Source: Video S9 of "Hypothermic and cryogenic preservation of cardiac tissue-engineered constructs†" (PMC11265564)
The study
The authors build cardiac constructs from 90% human iPSC-derived cardiomyocytes and 10% human fetal cardiac fibroblasts in a gelatin methacryloyl-collagen hydrogel, supported by a melt-electrowritten polycaprolactone scaffold with hexagonal pores (nominal side 400 µm). They store them cold or frozen and test their state after rewarming.

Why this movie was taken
It belongs to a comparison of cardiomyocyte ages and storage methods. This construct was made with differentiation-day-14 cardiomyocytes, cultured 7 days, kept 3 days at 4 °C in HypoThermosol, then rewarmed and cultured 3 days (D7+3). Unstained bright-field view, single panel; no fluorescent marker, so colour reports nothing specific. Filmed with a camera on the microscope, on a warm plate at 37 °C; videos are stated to last 20 s. No clock or scale bar.

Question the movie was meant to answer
Does the construct contract at this time after storage, and if so, where, how regularly and how well coordinated across the field?

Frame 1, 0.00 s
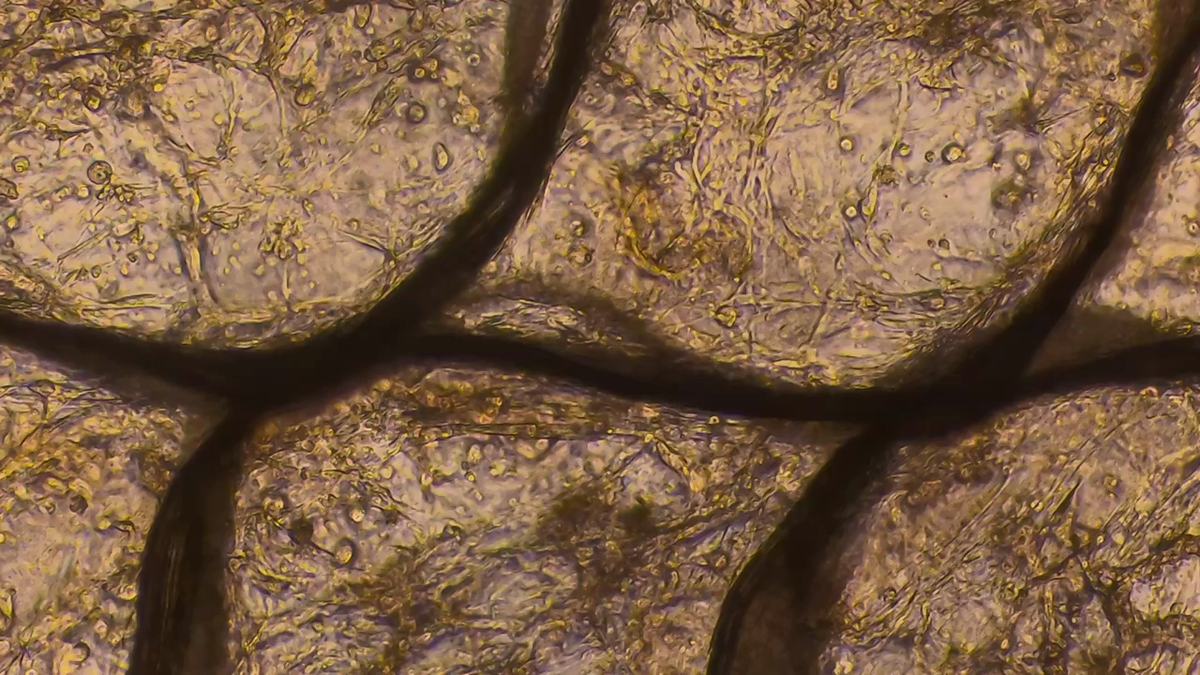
The construct is a thin piece of engineered human heart muscle: iPSC-derived cardiomyocytes and a minority of cardiac fibroblasts share a gelatin-collagen gel held by polycaprolactone struts, the thick opaque walls between the cell-filled pores. In working tissue of this kind, a spontaneously active cardiomyocyte fires, current passes to its neighbours through gap junctions, calcium enters and is released from internal stores, and the sarcomeres shorten. Fibroblasts and matrix carry that force to the struts, which bend and recoil if they are compliant enough. Three days at 4 °C slows ion pumps and metabolism, and rewarming adds oxidative and calcium stress, so beating now would require surviving membranes, calcium handling and cell-to-cell contacts.

Three days after rewarming, the pores still hold a dense cellular network. Elongated cells line up along the struts, especially around the curved pore corners, probably because tension and adhesion guide them there. The pore centres are sparser in places, with scattered round, refractile bodies that could be dead, detached or simply unspread cells; bright field cannot tell these apart, nor cardiomyocytes from fibroblasts. Darker clumps are probably thicker cell aggregates. One still image cannot show whether the tissue is contracting, so this frame serves as the position reference.

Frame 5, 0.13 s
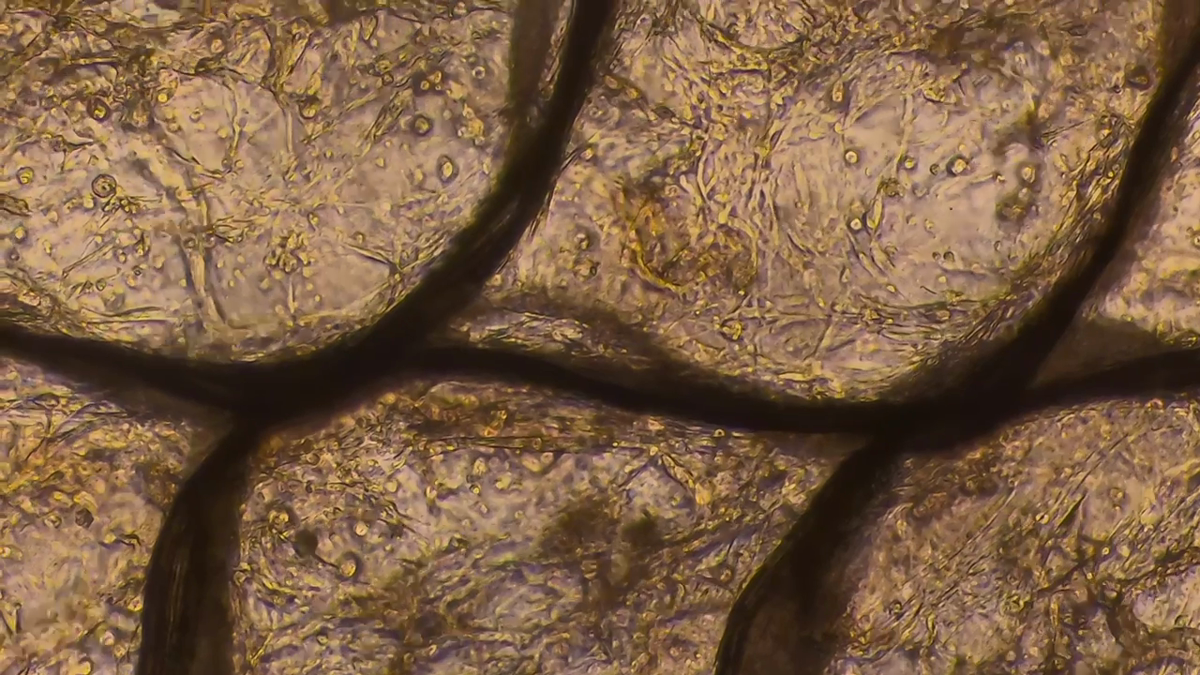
The whole piece of tissue sweeps toward the lower pores, probably as one phase of a contraction cycle, though this view alone cannot prove it or say whether cells are shortening or recoiling. Cells in every pore and the polycaprolactone struts travel together, by about 0.8% of a pore's width at 0.06 s and 2.3% at 0.13 s. The motion is still under way, with no sign yet of slowing. If it is a twitch, calcium-triggered sarcomere shortening would be pulling through matrix and scaffold; if it is recoil, stretched matrix and struts would be springing back as cross-bridges let go.

The pores show little obvious narrowing and neighbouring cells largely keep their spacing, so local shortening is not resolved. Cardiomyocytes outside this view may be pulling the field as a passive sheet, or those inside may be acting in near synchrony. A knock to the dish or camera would look similar. Return to the starting position, repeated at intervals, would favour beating; shared motion alone does not demonstrate electrical coupling.

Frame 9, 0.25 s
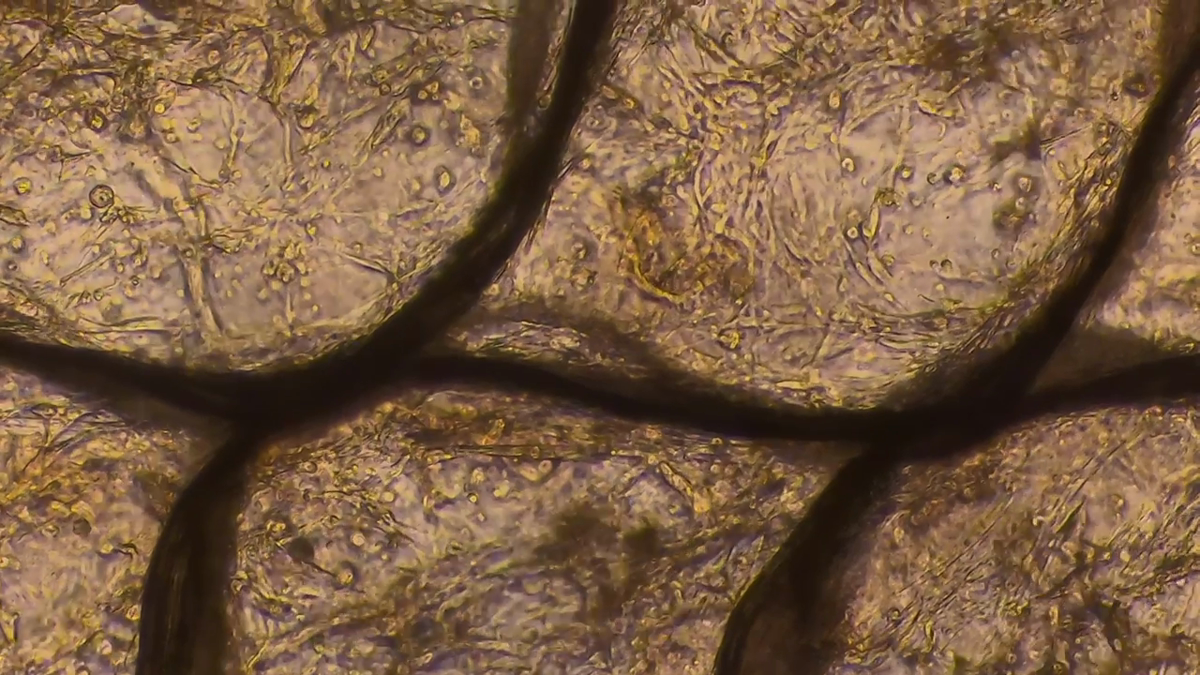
The construct continues the same stroke toward the lower pores and is now slowing toward a turning point. Cells and struts cover roughly another 1.5% of a pore's width, making almost 4% since the start, and the last 0.06 s adds only about 0.5%. This is one smooth move without a halt between its two halves, so it is a single phase of the cycle and not a twitch followed by its relaxation.

The tissue is no longer moving quite rigidly: the field is about 0.4% shorter along the line of travel than at the start. That is small, but it is what local shortening, or a slight tilt of a loosely held sheet, would give. If cardiomyocytes are shortening here, their calcium would be near its peak and cross-bridges engaged; if they are recoiling, calcium would be returning to stores and leaving the cell while matrix and scaffold spring back. A stroke of about a quarter of a second is compatible with either.

No pacemaking site is resolved, and stage vibration remains possible until the motion is seen to reverse and repeat.

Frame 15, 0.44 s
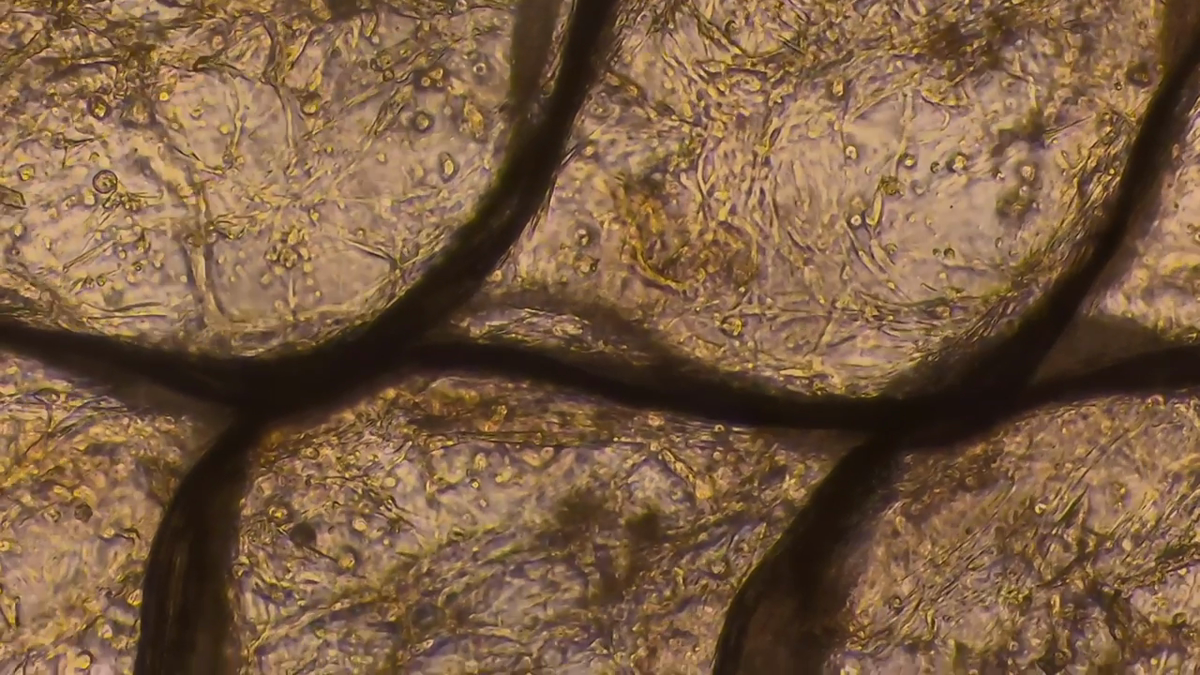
The construct reverses: cells and struts reach their lowest position near 0.31 s, then travel together toward the upper pores, by about 2% of a pore's width at 0.44 s. This is the first return stroke of a single cycle, since the tissue is coming back over the path it has just taken. The outward stroke alone took about 0.3 s, which leaves room for one cycle in a little over half a second.

Which half is contraction is not settled, because two clues disagree. The return is the faster stroke, already quicker at its peak than the outward one, and cardiac shortening is commonly faster than relaxation; that would make the upward move the twitch, with calcium released and cross-bridges forming. But the tissue is about 0.5% shorter along the line of travel around the lower turn than at the start, which would instead make the lower position the contracted one and this move relaxation, with calcium being cleared and the scaffold recoiling.

The shortening is too slight and too shared to assign to particular cells. Return to the starting height, and a steady repeat, would favour beating over a passing disturbance.

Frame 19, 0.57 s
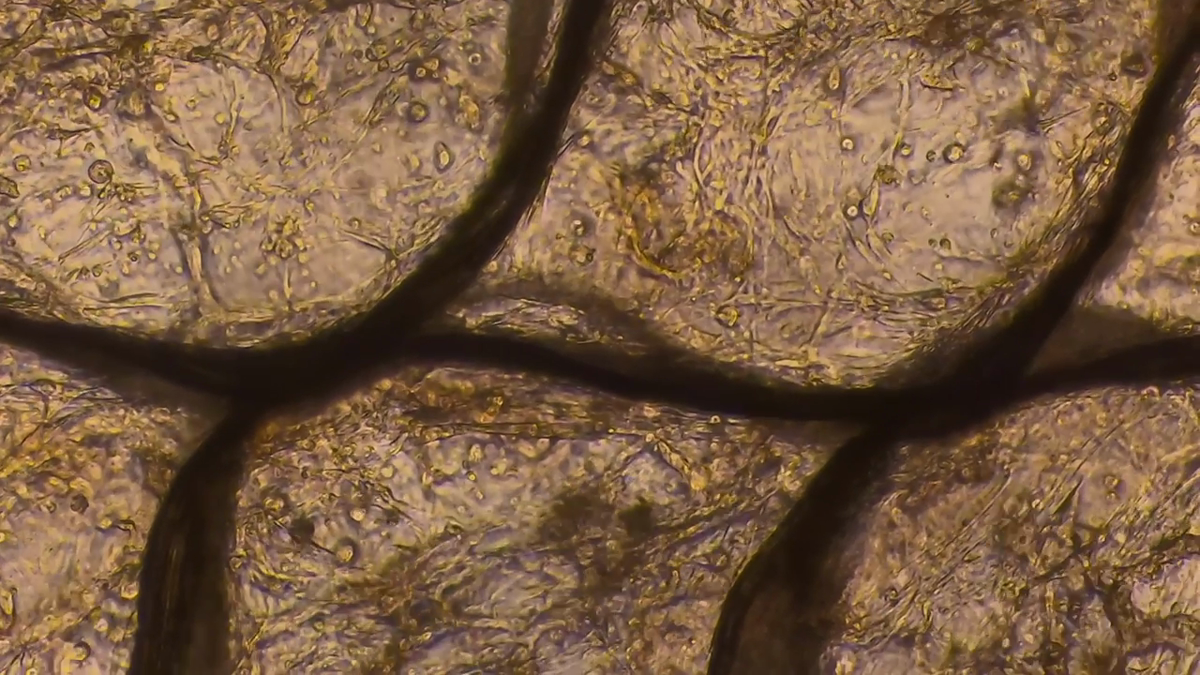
The construct completes its first cycle. Cells and struts travel roughly another 1.7% of a pore's width toward the upper pores, nearly all of it by 0.51 s, and are almost still at 0.57 s within about 0.1% of their starting height. The whole return is therefore about 4%, equal to the outward stroke, and took about a quarter of a second against roughly 0.3 s outward.

An equal out-and-back cycle in about 0.55 s suits one twitch and its relaxation, with calcium released and cleared once. The tissue also regains its original length along the line of travel, so the small shortening is elastic and reversible. If the upper position is the relaxed one, the stillness here is diastole, with pacemaking cells drifting toward threshold; if it is the contracted one, cytosolic calcium is still high and cross-bridges are holding.

One cycle cannot show regularity. It also does not locate the contracting cells, since a sheet pulled from outside the view would return in the same way.

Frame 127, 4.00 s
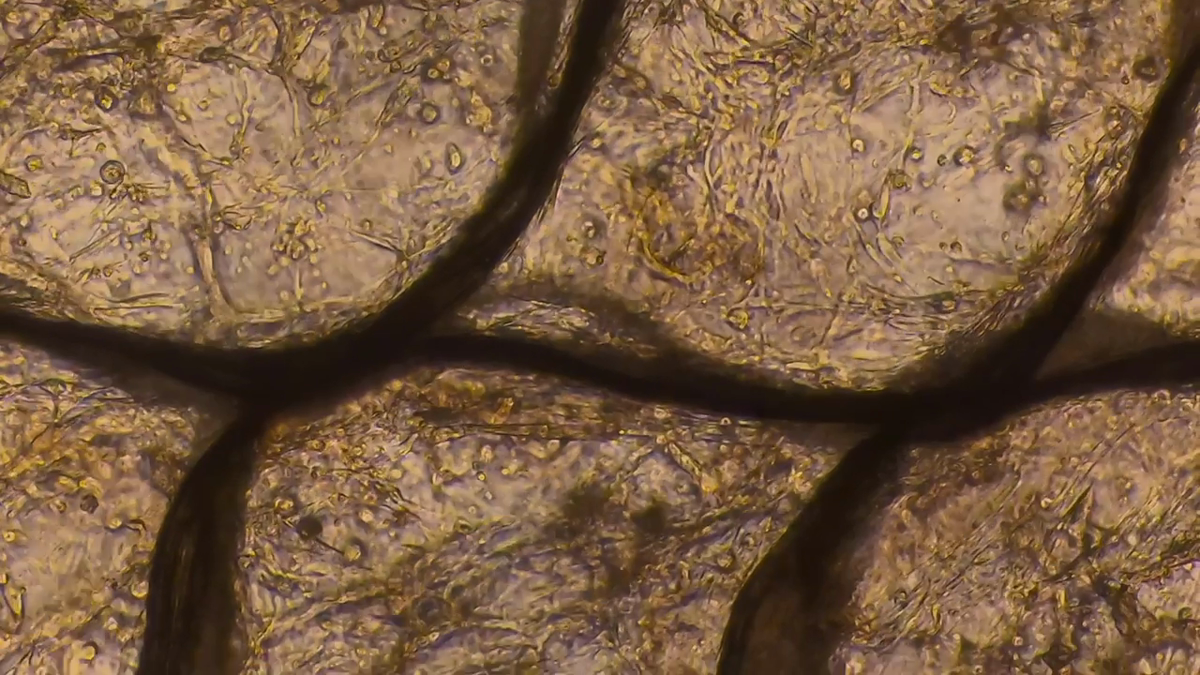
The construct is beating as one unit, with six evenly spaced cycles completed since the first, averaging about 0.58 s or roughly 103 per minute. In the last of them cells and struts leave the upper position after 3.56 s, travel nearly 4% of a pore's width toward the lower pores, turn near 3.8 s and are back by 4.00–4.04 s. Ordered repeats of this size favour a calcium-driven twitch over a random knock. The rate is fast beside stem-cell-derived heart tissues in other work, such as a mean of 0.5 Hz in fibrin constructs (PMC3197640).

The motion is not purely rigid. At each lower turn the tissue within each well-resolved pore is about 0.5–1% shorter along the line of travel than at the upper turn, and cells in the lower pores spread slightly apart across it. The pattern differs between pores and recurs beat after beat, so the tissue itself deforms, which a vibrating camera or stage would not produce. Active shortening here, or passive stretching and tilting by a pull from elsewhere, could both do this.

The outward stroke takes about 0.34 s and the return about 0.25 s, so the upward stroke remains the faster. The tissue has also drifted sideways by about 2% of a pore's width.

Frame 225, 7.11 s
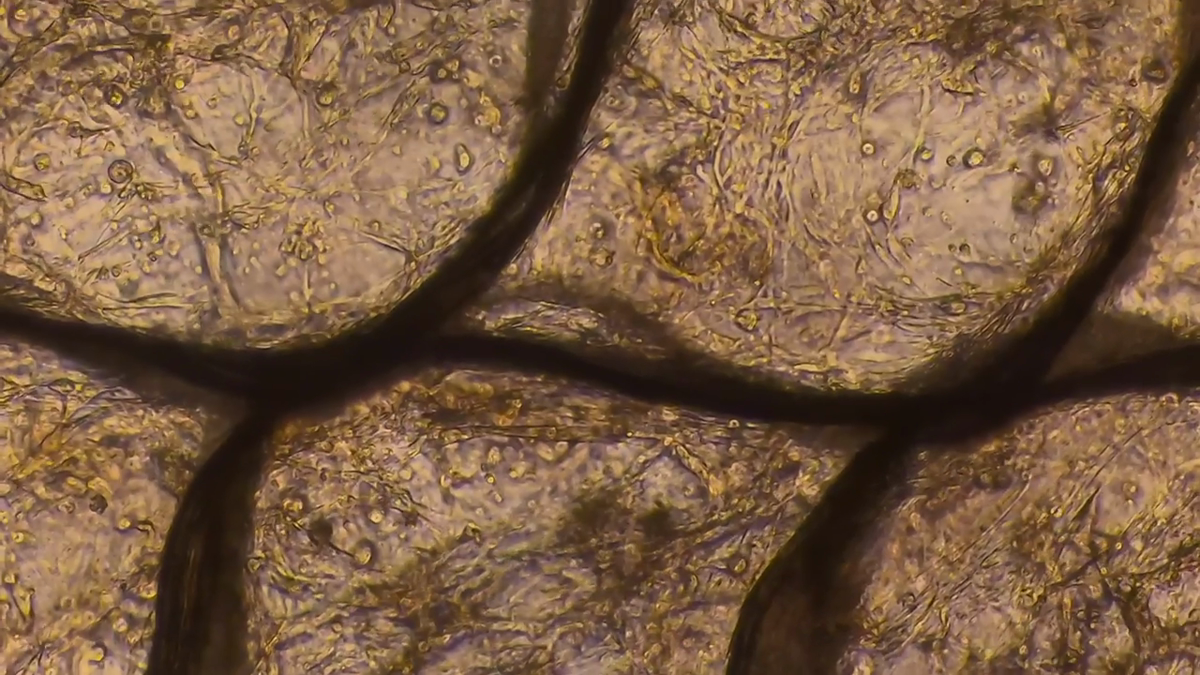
The construct is still moving as one unit at much the same pace and reach, which supports a regular spontaneous beat. Cells and struts travel about 4% of a pore's width toward the lower pores, turn near 6.76 s, return by 6.98 s, pause until about 7.05 s and start down again by 7.11 s. The five cycles in this interval average just under 0.6 s, roughly 101 per minute, and none is missed or added.

If cardiomyocytes drive this, a stable pacemaking source is probably triggering calcium release and clearance each time, with no visible fatigue.

The stroke shape also repeats: the move toward the lower pores takes about a third of a second and the return about a quarter. A fast and a slow phase suit contraction and relaxation, which are separate processes, better than a symmetric vibration. The faster stroke is commonly the contraction, but the pores are again slightly shortened along the line of travel at the lower turn, so the assignment stays open. That deformation is about 1% or less and could be active or passive. The tissue has also shifted sideways by about 1.5% of a pore's width, probably continuing drift.

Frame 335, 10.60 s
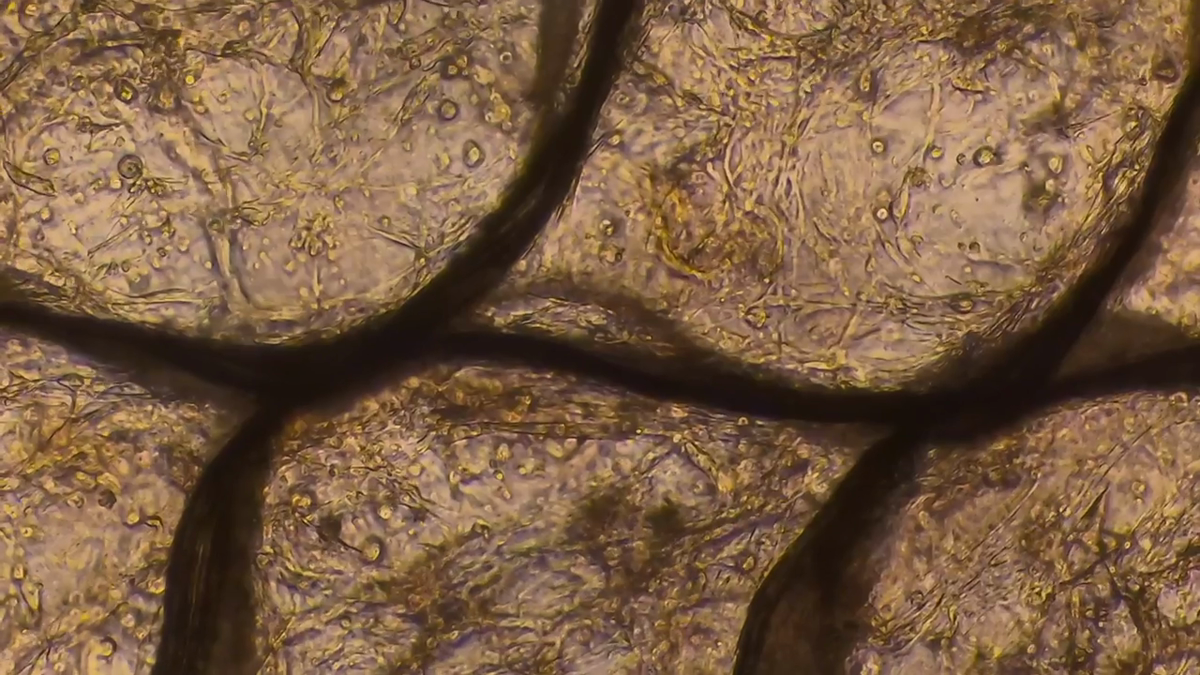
The construct keeps the same fast rhythm, strengthening the case for sustained spontaneous beating. From about 10.03 s cells and struts travel together toward the lower pores, turn near 10.25 s, return by about 10.5 s, pause briefly and start down again by 10.60 s, with a full reach of about 4% of a pore's width. The six cycles of this interval average about 0.58 s, evenly spaced, so there is no marked slowing.

Such automaticity would suit young iPSC-derived cardiomyocytes: in other work, these cells fire without stimulation largely because they lack inward-rectifier potassium current, while the size of their pacemaker current is debated (PMC10751953). If they drive this motion, their calcium cycling and energy supply are keeping pace with no visible loss of reach.

No wave of shortening is seen crossing the pores, which move within about 0.01 s of each other. That does not separate coupled contraction from passive pulling: in other sheets of these cells excitation travels at about 0.2 m/s (PMC7511828), fast enough to cross this view in about that time. The slight shortening of the pores at each lower turn continues. The further sideways shift of nearly 2% is probably drift.

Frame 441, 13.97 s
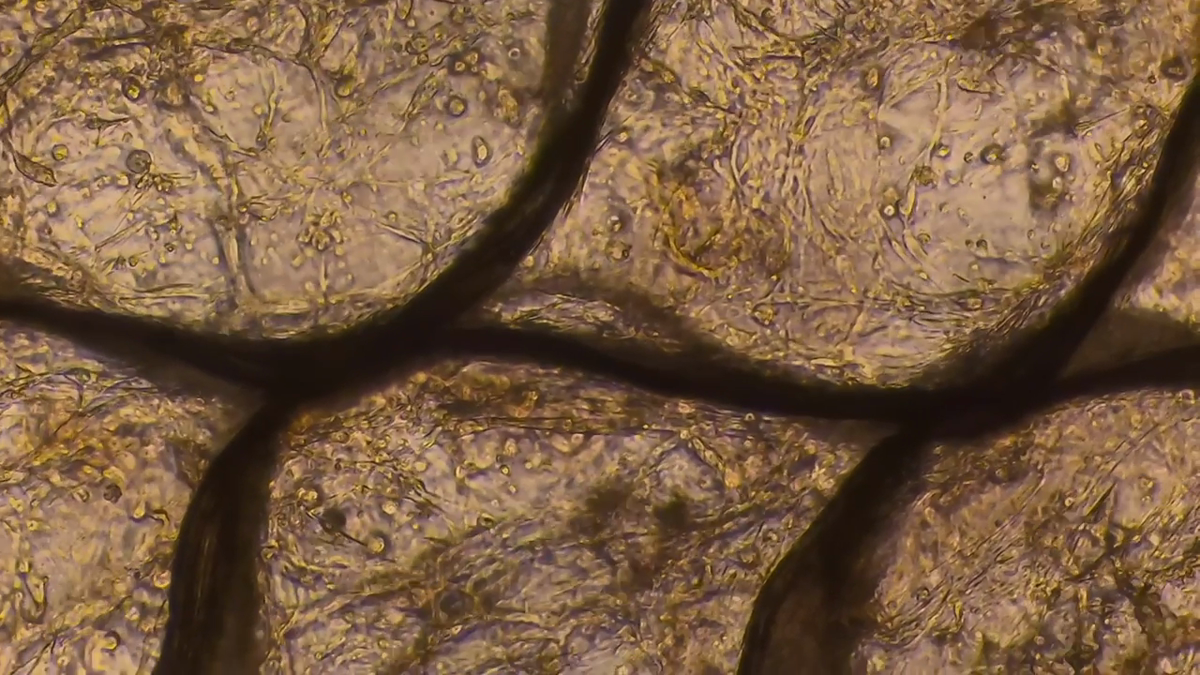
The construct is still beating as one unit with no visible slowing almost 14 s into the recording, but its reach has begun to fall. Cells and struts stay near the upper position from 13.40 to 13.52 s, travel about 3.7% of a pore's width toward the lower pores, turn near 13.77 s and return by about 14.0 s. Earlier beats in this interval covered about 4%; those from about 12.8 s cover roughly a tenth less. The six cycles still average about 0.58 s, so timing is regular to within a few percent.

A smaller stroke at an unchanged rate points away from the pacemaker and toward the pull itself. Cardiomyocytes may be releasing slightly less calcium or shortening less, or the sample may be held differently against the dish as it drifts. The movie does not separate these.

The pause at the upper position lasts about as long as in earlier cycles. If it is diastole, calcium is low and pacemaking cells are drifting toward threshold, but the faster upward stroke still leaves that assignment a guess. A further sideways shift of a little over 1% is probably continued drift, now slower than at first.

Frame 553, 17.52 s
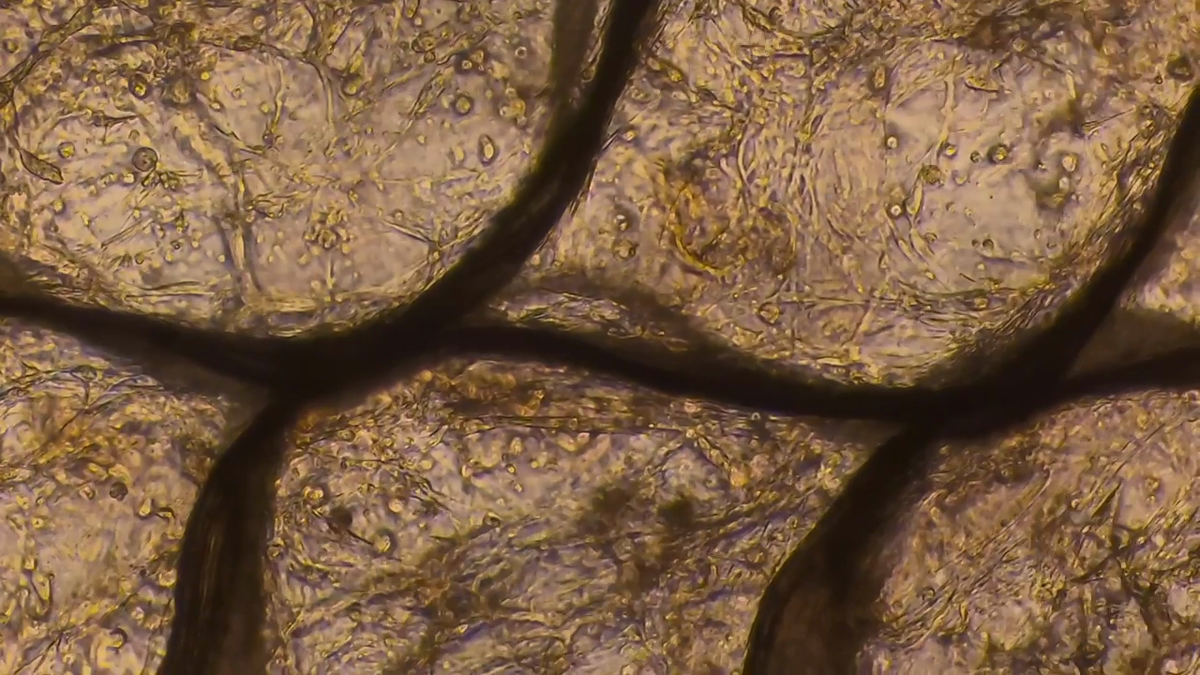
The construct keeps its sustained, steady rhythm more than 17 s into the recording, so if cardiomyocytes drive it, their membranes, calcium stores and energy supply still support every beat three days after rewarming. The strength of the motion is less well kept: beats now cover about 3.3–3.7% of a pore's width, against about 4% earlier. Cells and struts leave the upper position after about 17.0 s, turn near 17.3 s and are back by 17.52 s. Turning points from 3.8 s onward fit 23 cycles averaging near 0.587 s, about 102 per minute. Such steadiness would suit one dominant pacemaking site rather than competing ones, while the reduced reach could reflect weaker shortening or a change in how the sample is held.

The outward stroke starts gradually and the return is clearly faster, which by the usual rule would make the upward stroke contraction, but the pores are again slightly shorter along the line of travel at the lower turn. All pores move together, so coupled contraction here and pulling from outside are both still possible. Their uneven, repeated deformation is hard to reconcile with vibration of the whole field. Cell arrangement is otherwise unchanged, apart from about 1% more sideways drift.

